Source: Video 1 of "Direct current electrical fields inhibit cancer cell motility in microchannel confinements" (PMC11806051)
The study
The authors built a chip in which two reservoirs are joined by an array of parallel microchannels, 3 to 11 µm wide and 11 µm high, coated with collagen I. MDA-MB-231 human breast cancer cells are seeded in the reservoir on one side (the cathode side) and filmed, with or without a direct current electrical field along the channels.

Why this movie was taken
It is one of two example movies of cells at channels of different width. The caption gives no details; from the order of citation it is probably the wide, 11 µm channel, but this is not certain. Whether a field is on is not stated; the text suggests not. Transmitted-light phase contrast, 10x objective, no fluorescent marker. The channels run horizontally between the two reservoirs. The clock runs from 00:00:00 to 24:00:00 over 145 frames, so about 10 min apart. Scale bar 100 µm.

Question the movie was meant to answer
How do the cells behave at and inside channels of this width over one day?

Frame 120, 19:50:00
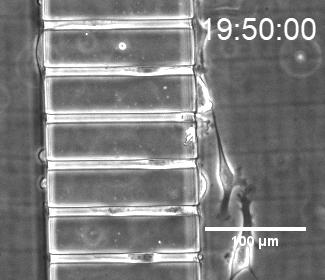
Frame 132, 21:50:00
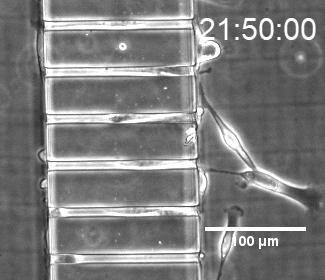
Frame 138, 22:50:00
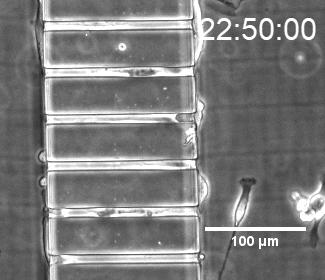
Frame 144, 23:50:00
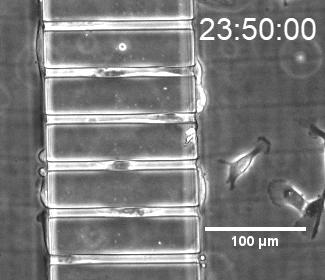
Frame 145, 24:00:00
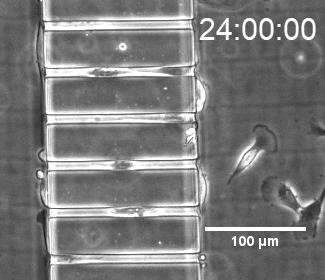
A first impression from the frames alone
Two touching cells lose both wall tethers in the same interval and recoil together. Seen: between 22:00 and 22:10 both tails vanish; the wall-side body shifts about 65 µm and its partner 35–40 µm, and both are round and touching at 22:50. Inference: the contact carries force, so failure of one tether may have overloaded or unloaded the other. This would be force coupling between cells usually treated as individual migrators. A common disturbance is possible, but a third spindle nearby kept its tail.

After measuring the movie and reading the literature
Two touching cancer cells lose their tails together
In one pair of touching breast cancer cells, both rear attachments at the channel wall were lost within the same ten minutes and both cells jumped forward, which fits one cell pulling the other but does not prove it.

Causation was not tested and cannot be with these movies: frames are ten minutes apart, there is no force or junction readout, and there is one event.

After crossing the channels, cells spread in the far reservoir, often with a long tail fixed at the channel wall. Two met at about 20 h. The wall-side cell (A) had a tail along the wall; its partner (B) sent one arm to the wall and a broad front away from it.

The event itself is real. Both tails are visible at 22:00 and gone at 22:10. A's tail contrast falls to that of empty background; B's falls to about a third and stays slightly above it. A moves 66 µm and B 33 µm. The stage did not jump, the clock is continuous and a third cell kept its tail.

The evidence for pulling lies mostly before the snap. The contact point was carried away from the wall as B advanced; A's end there was tapered, its tail grew thin and beaded, and its body sped up to 23 µm in the last interval. After release A lay 35 µm past its visible tip, still against B. I compared three other cells that lost a long tail and recoiled 35-40 µm: none had its body centre past its farthest visible tip. One of them, however, reached about its dark front edge, and another had a cell near it at the image border.

Several findings count against the stronger claim. A's path was closer to its own axis than to B's path, B's jump was no larger than a lone recoil, and A lagged B until the last interval. A front of A hidden over or under B is possible. Three other linked pairs that released parted at the link, so joint release with a surviving contact is 1 of 4 such events seen, and 0 in the other movie. I put a force-bearing contact at about 70% and a cascade from one tail to the other at about 40%.

The source paper analyses cells migrating one at a time in channels; none of its five figures shows a pair or a recoil. Tension across two-cell contacts and simultaneous retraction are known from hemocytes and neural crest, where cells part at the contact. What remains is one example in MDA-MB-231 where the contact held and the far anchors went: a modest new case of a known kind. Cutting one tail under fast imaging would decide it.

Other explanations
(1) Two ordinary tail retractions close in time, A drawn in by its own front hidden over or under B. For: sudden recoil is ordinary here (3 comparison cells); A moved nearer its own axis than B's path; event picked after the fact. Against: contact and A's body were carried along before release; A passed its visible tip by 35 µm. About 25%.
(2) B's advance overloaded both anchors, which failed separately. Needs a force-bearing contact but no cascade; 10 min sampling cannot tell it from load transfer. About 30%.
(3) Common disturbance (flow, jolt, focus). Against: no stage jump, nearby spindle keeps its tail, wall cells stay. A very local pulse cannot be excluded. About 3%.
(4) Rounding for division or death. For: bright, round and blebbing at 134-139. Against: two tails vanish as rounding starts; spread fronts are back by frames 142-145. About 2%.
(5) Field switching: no field is stated and the neighbour does not react. Below 1%.

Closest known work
Nearest: PMC4398973 (Davis 2015, opened in passages): colliding Drosophila hemocytes couple their actin networks, tension builds, and on release both lamellae retract simultaneously, faster than in free cells. Same: synchronous retraction of two coupled cells. Different: there the contact breaks and cells repel; here the contact holds and the far tails go.
PMC5988567 (Roycroft 2018, opened in passages): tension builds across neural crest pairs; laser ablation of the contact speeds separation. Same: tension in a two-cell contact. Different: N-cadherin cells that part; no paired tail release in the passages read.
PMC7985374 (Zhang 2021, opened in passages): MDA-MB-231 doublets (daughters that stay together) in confinement; no paired tail release in the passages read.
Not opened, openings of abstracts only: PMC10881163 (abrupt retraction of a narrow trailing edge in fibroblasts); PMC8460252 (zebrafish progenitors dragged through retained contacts).
Left as new: one MDA-MB-231 pair in which the contact held and both rears were lost within 10 min. Not met in 10 searches of titles and abstracts.

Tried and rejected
Bright-halo segmentation merged A and B, so bodies were read by hand. Stage jump, splice and focus change were looked for and not found at 133-134; the largest reservoir change is at frame 114, unrelated. A coincidence rate from tail lifetimes was dropped: too few events and the case was chosen after seeing it. Comparison recoils: 103-104 about 40 µm and 43-44 about 35 µm, Video 2 126-127 about 35 µm; the short-tailed cell at 13-14 hardly moved, so recoil does not follow every tail loss. Video 2 126-127 had a neighbour ahead across a gap of about 12 µm, so it is not a test of a touching pair; that neighbour kept its tail. First analysis run failed on a missing library.

